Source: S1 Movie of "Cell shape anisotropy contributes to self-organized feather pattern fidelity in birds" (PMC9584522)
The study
The authors compare how feather follicle precursors (primordia) become arranged in the embryonic skin of several bird species, and use cultured skin explants, drug treatment, stretching and live imaging to ask which tissue properties affect the regularity of the pattern.

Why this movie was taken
It shows an un-patterned region, located lateral to the regions competent to form primordia, for comparison with movies of the first competent segment. A dorsal skin explant from a membrane-GFP Japanese quail embryo (stage HH29), with no drug treatment mentioned, was cultured dermal side down on a nitrocellulose filter at 37°C and filmed at dermal level by spinning-disk confocal (25× objective). Grey signal is membrane GFP, outlining cells. Single panel, 49 frames, no printed clock or scale bar. The caption says 2 h; the methods say one image every 5 min, which would make 49 frames about 4 h, so the frame interval is uncertain.

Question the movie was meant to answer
What shapes do dermal cells have in un-patterned skin, how do they move, and does this change over time?

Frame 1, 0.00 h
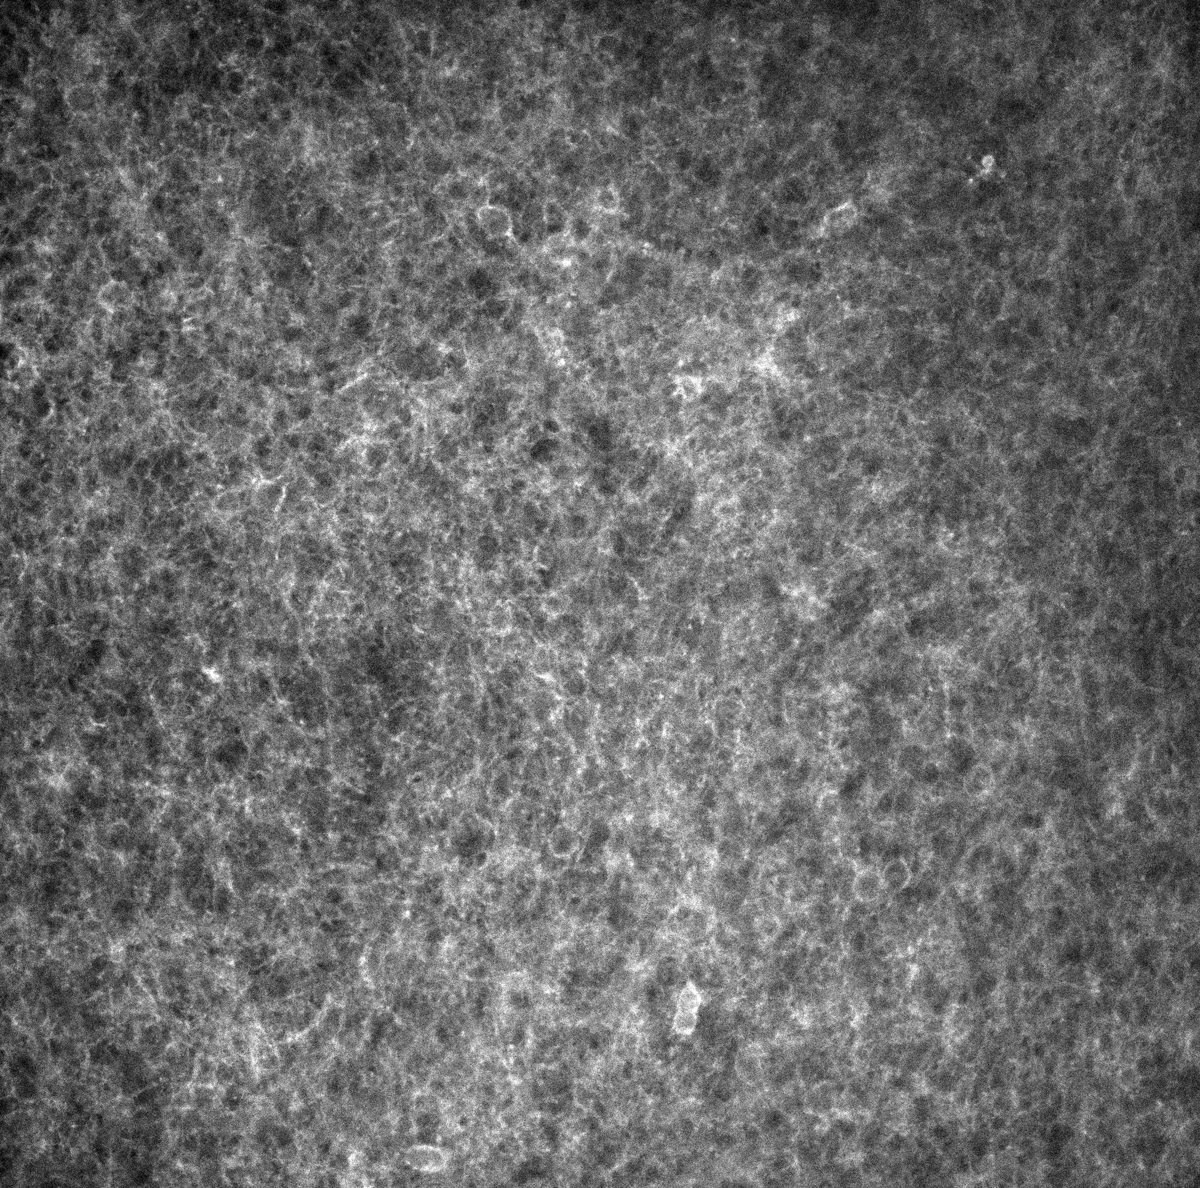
This is loose embryonic dermis, a mesenchyme of fibroblast-like cells lying in extracellular matrix beneath the epidermis. In bird skin generally, epidermis and dermis signal to each other (Wnt/β-catenin, EDA and FGF are among the pathways), and dermal cells gather into condensations under epidermal placodes to make feather primordia. That competence spreads across the skin in sequence. The region filmed lies lateral to the competent areas, so it offers a baseline: how dermal cells are shaped and how they move without a primordium pattern to organise them.

At the start, the dermis appears dense and unpatterned. Membrane GFP traces a felt of fine, short processes around darker cell interiors, as expected of mesenchymal cells that extend thin protrusions and contact many neighbours. The processes point in many directions, with no obvious shared axis across the tissue, and no compact, regularly spaced clusters mark condensations. The brighter patches are irregular and may simply reflect membrane overlap or uneven depth of the dermis in the focal plane.

A few scattered cells have smooth, rounded, bright outlines. They are probably rounding for mitosis, though blood or dying cells could look similar. One frame cannot show movement, so whether cells migrate, and in which direction, remains open.

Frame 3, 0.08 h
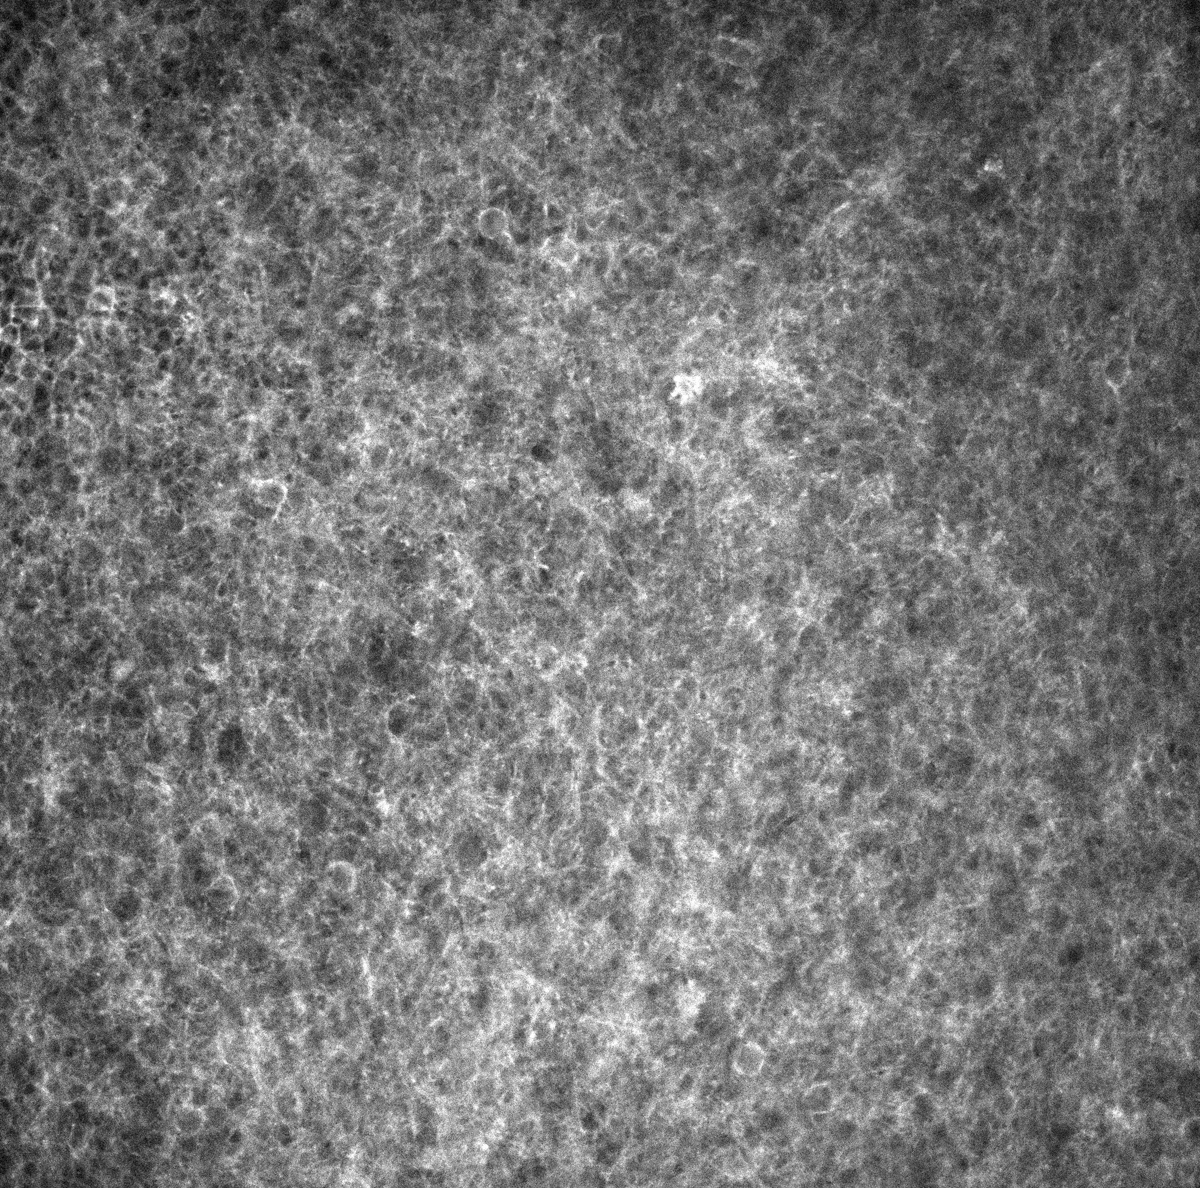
The dermis holds its position over these first two intervals and shows no sign of collective flow. The bright membrane cluster and the dark cell near the middle of the field stay put, while the fine processes between cells look different from frame to frame. Dermal cells probably extend and retract protrusions without travelling far, but the focal plane also shifts, so not all of this change can be credited to the cells.

That shift shows at one edge, where a honeycomb of tightly joined, polygonal cells appears and then partly fades. These are probably basal epidermal cells entering the optical section, not dermis condensing.

Rounded cells come and go singly. One keeps its place and becomes more evenly round, and another appears and remains, as expected of cells entering mitosis. A bright two-lobed profile loses its sharp outlines; it could be a pair of daughters flattening after division, or cells leaving focus. No condensation has formed.

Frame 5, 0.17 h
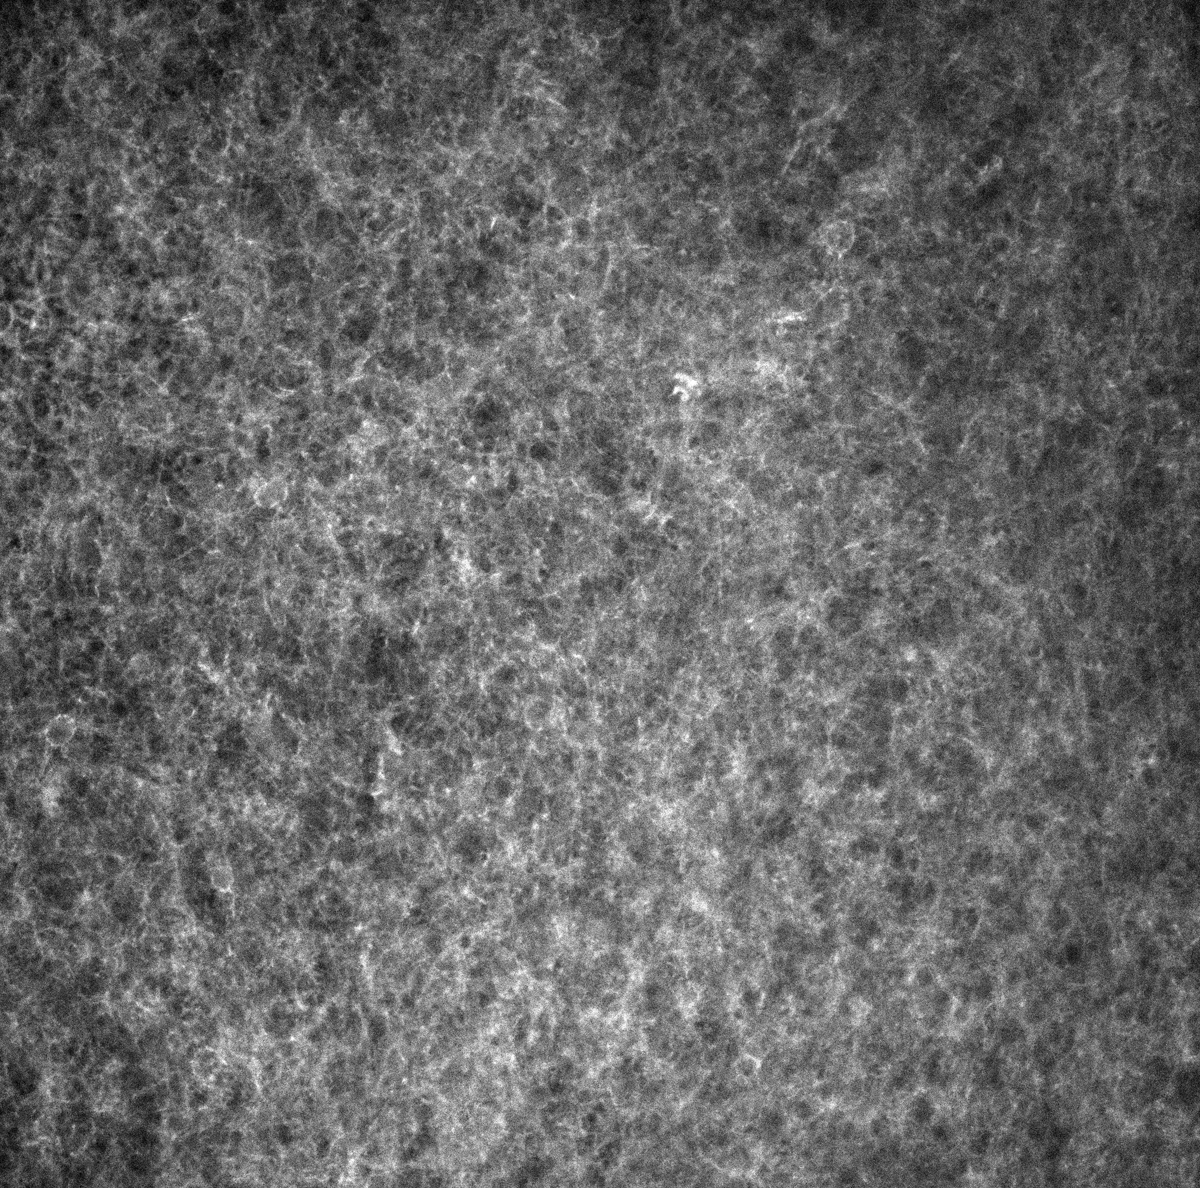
Proliferation, rather than migration, gives the clearest activity in this dermis. One rounded cell becomes two small, touching rounded profiles at the same site, and then only a short bright membrane streak remains there. This sequence fits cytokinesis, with daughters relaxing back into the mesh and the streak marking their new shared membrane. Two overlapping cells leaving focus could look similar. Another rounded cell shrinks to a small ring, which could be shape change or loss from the optical section, while new rounded outlines appear singly elsewhere. Divisions, if that is what these are, seem scattered rather than focused at any site.

The tissue still does not flow: the bright cluster and dark cell near the middle keep their positions while the processes around them rearrange. The epidermis-like honeycomb persists for one frame, then largely gives way to mesenchymal texture, supporting a focal change. No condensation or shared cell axis has emerged.

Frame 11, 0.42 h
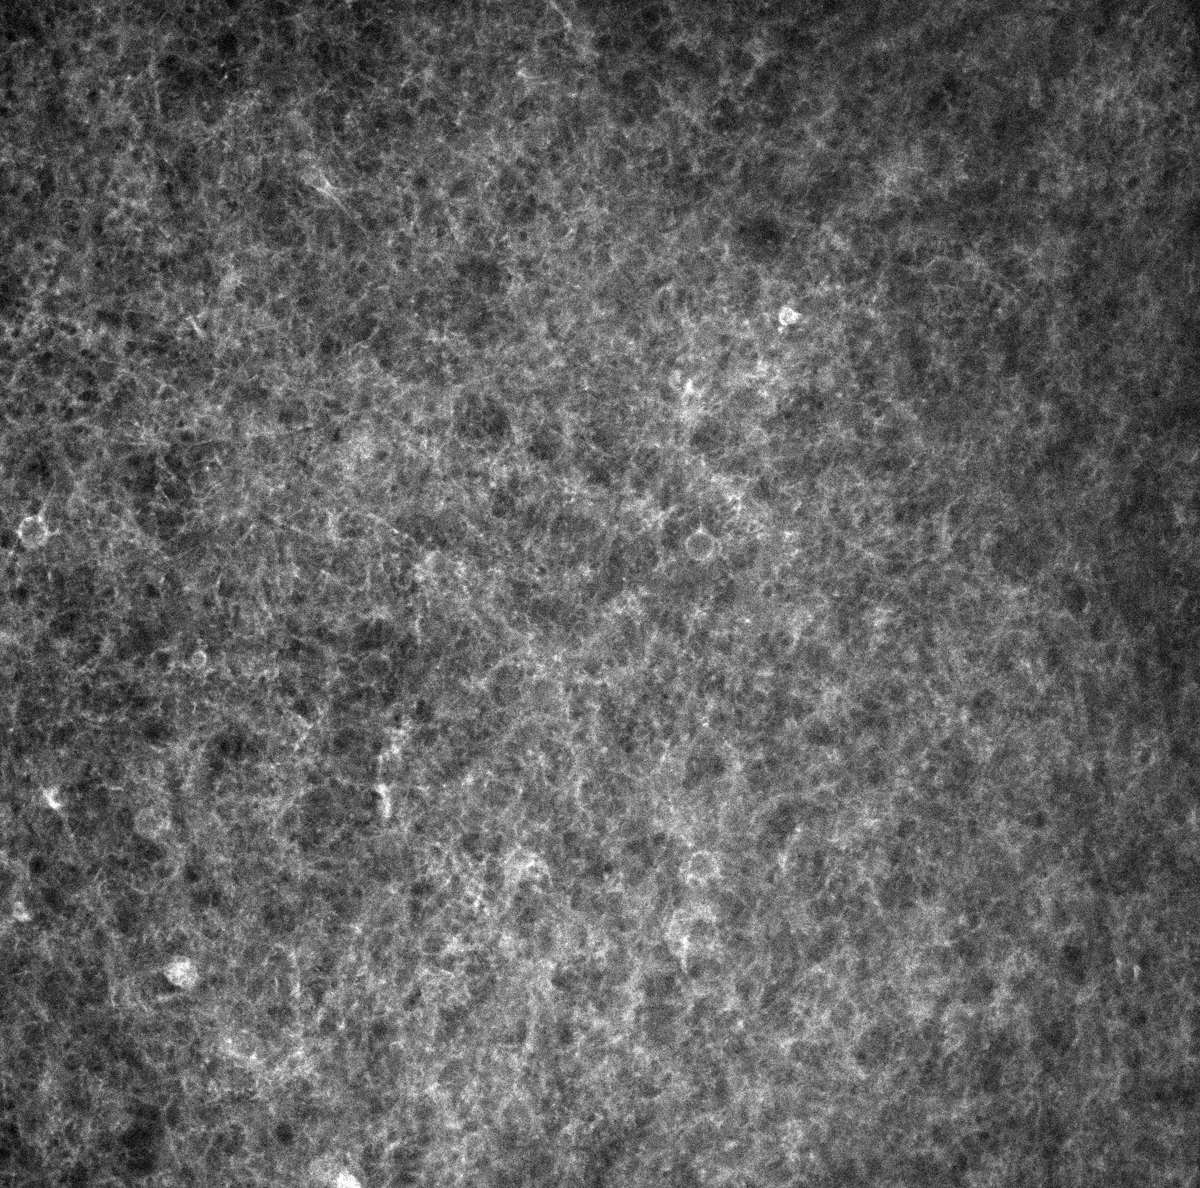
The dermis continues to turn over locally, cell by cell, with no collective movement or patterning. Two neighbouring cells just off the middle of the field seem to be at different stages of rounding. One is a bright round profile that gives way to an oblique streak and then fades, consistent with division and respreading. Beside it, another cell becomes a clean ring and holds that shape for several frames, as a mitotic cell would. Older rings elsewhere disappear, though drift in focus could hide some of them.

A different kind of profile now appears: compact, brightly filled bodies. One arrives abruptly, then stays put; a smaller one nearby becomes angular. A streak near the bright central cluster also contracts into a compact body, so not every streak should be read as a new daughter boundary. Packed membrane suggests dying cells or macrophages, but this label cannot distinguish them.

Around these, the fine processes keep remodelling without a shared axis, and no condensation forms.

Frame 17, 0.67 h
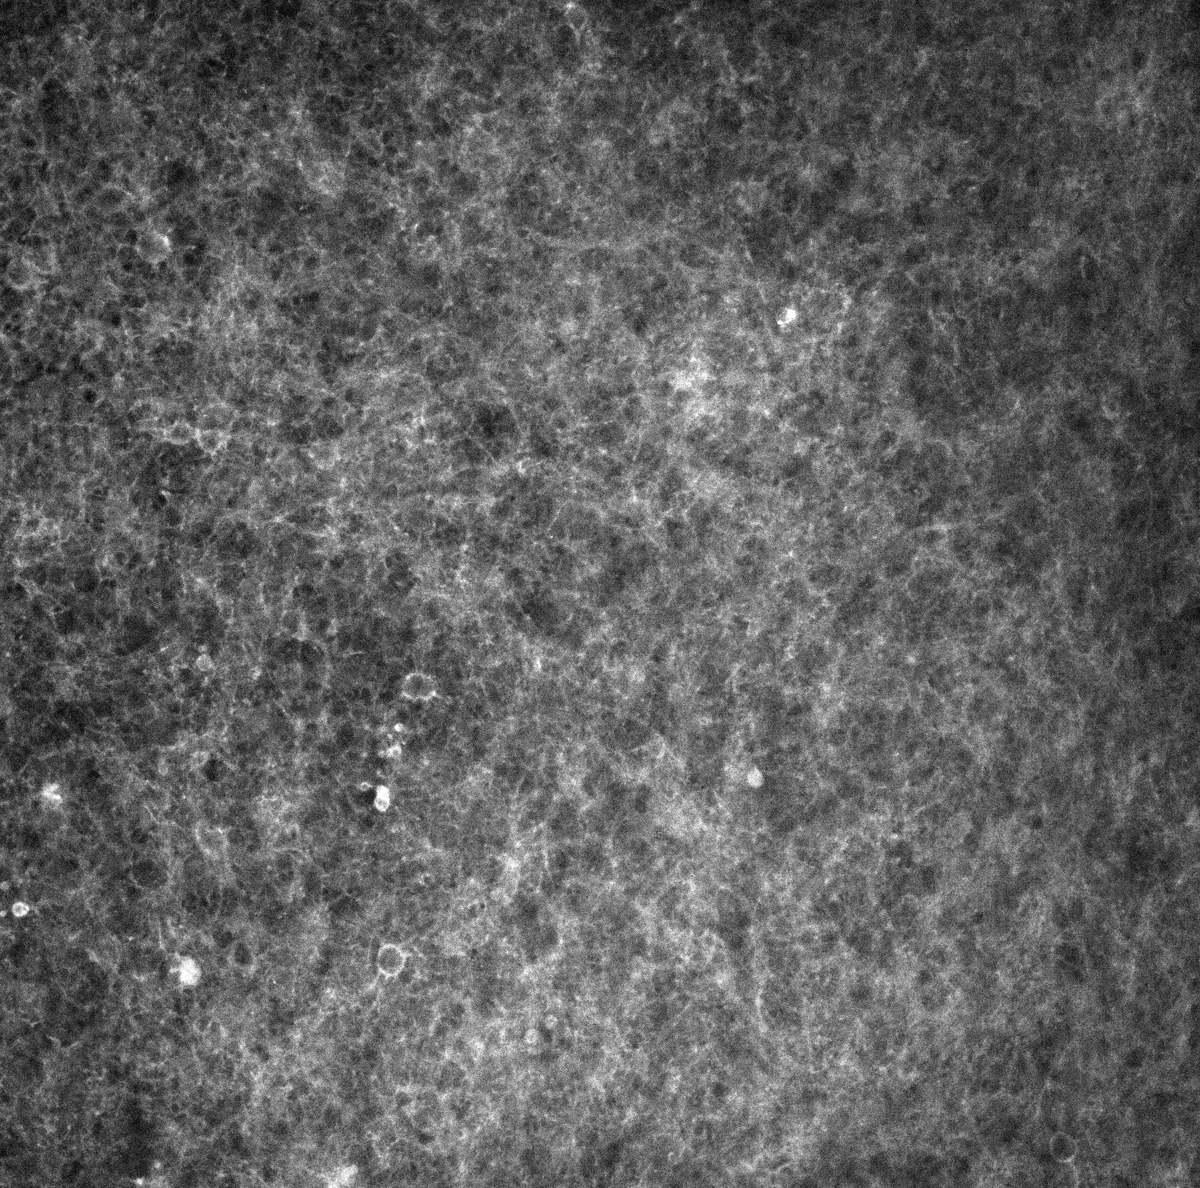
Dermal cells are dividing and apparently dying, and most of the tissue holds its place. One edge is the exception: where the epidermis-like honeycomb returns, the tissue begins to slide along the edge, together, by about a third of a rounded-cell diameter, while the central dermis hardly moves. That could be real tissue movement or partly a changing depth in a tilted layer.

In the close-ups, one cell sharpens from an angular outline still tethered by fine processes into a smooth ring, then elongates and dissolves back into the mesh, as in rounding, cytokinesis and respreading. Two other rounded cells elsewhere give way to touching pairs, which strengthens the earlier reading of division. The few division axes visible do not establish a shared orientation. Two more cells have newly rounded, one with its processes still attached.

Clean ring to split takes about two to four frames, roughly 5–10 minutes by the labels but 10–20 at the 5-minute interval. The latter better fits typical vertebrate mitosis, though this is not decisive.

Meanwhile, a bright streak and the wispy membrane beside it break into compact beads that stay put. That points to apoptotic fragmentation, possibly with macrophage uptake. No condensation has appeared.

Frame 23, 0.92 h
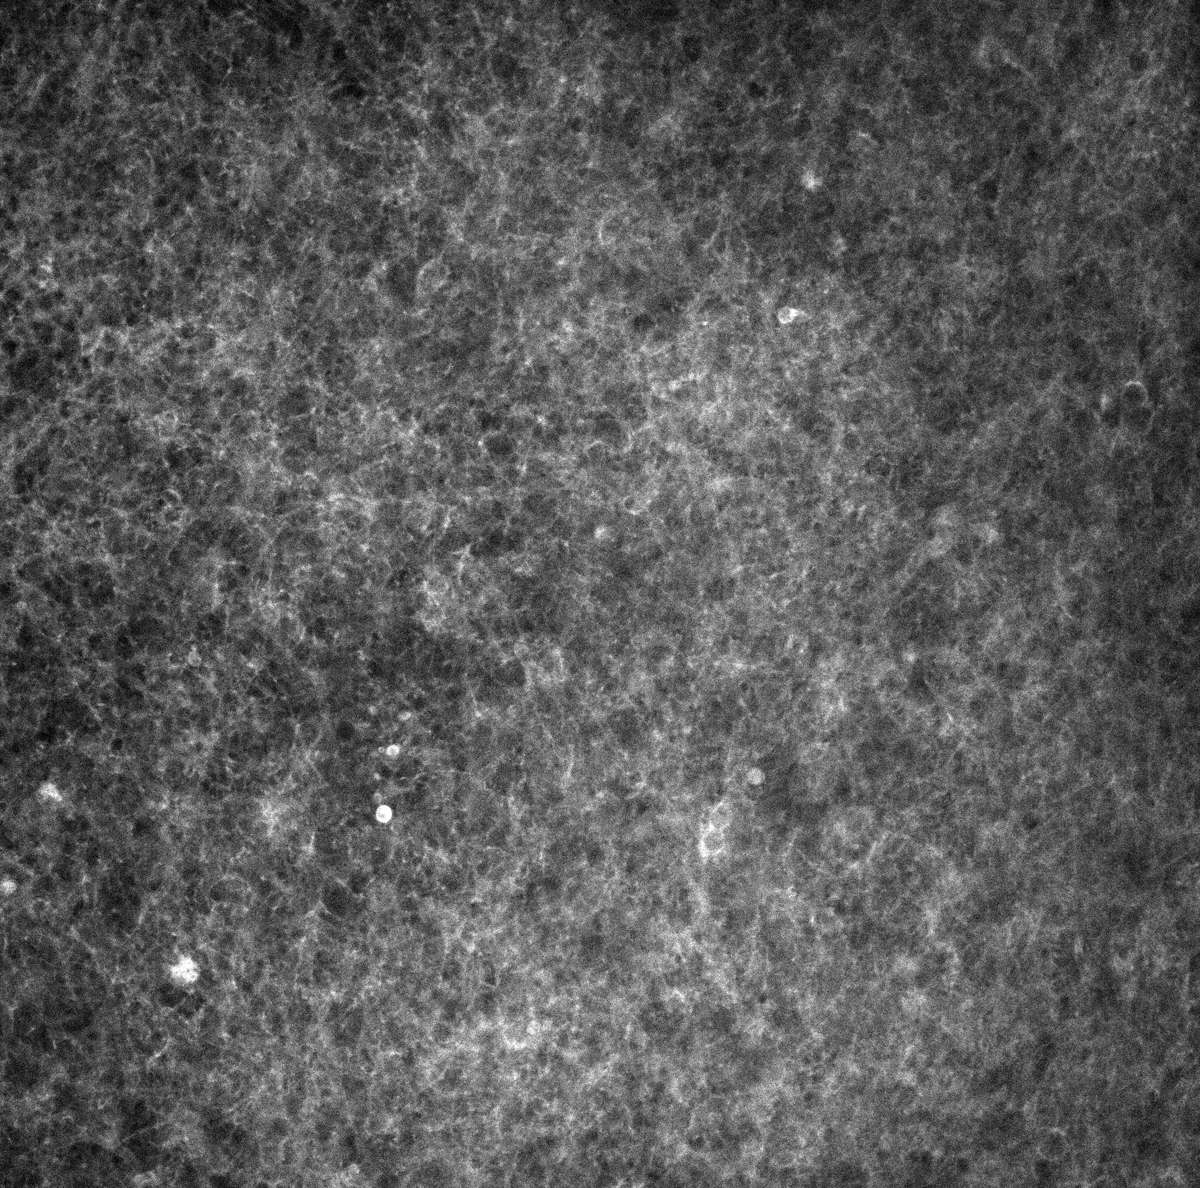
Dermal cells keep dividing in place, and the clearest divisions follow different axes. The elongated ring beside the beads splits into touching profiles and dissolves into the mesh within about three frames. Farther away, another ring becomes a side-by-side pair in one step and is gone in the next. A third cell, below the middle of the field, rounds and now looks like a stacked pair still joined to a long process. One other rounding cell also keeps a long process, probably an anchor for respreading, though it blurs before any split is visible. In mouse embryonic skin, dermal cells usually lose their projections when they divide, but some keep major processes and later migrate along them (PMC10553821).

The beaded remnants become fewer and rounder. The largest shifts about one body-width and becomes a smooth sphere, as expected of apoptotic bodies rounding up or inside a phagocyte. Another compact body creeps out of view, so it could be a motile phagocyte.

The bright central cluster has loosened, so it was probably not a stable condensation, although a focal shift could contribute. The tissue at the honeycombed edge creeps on in the same direction by roughly a quarter of a rounded-cell diameter. The rest of the dermis shows neither flow nor lasting alignment.

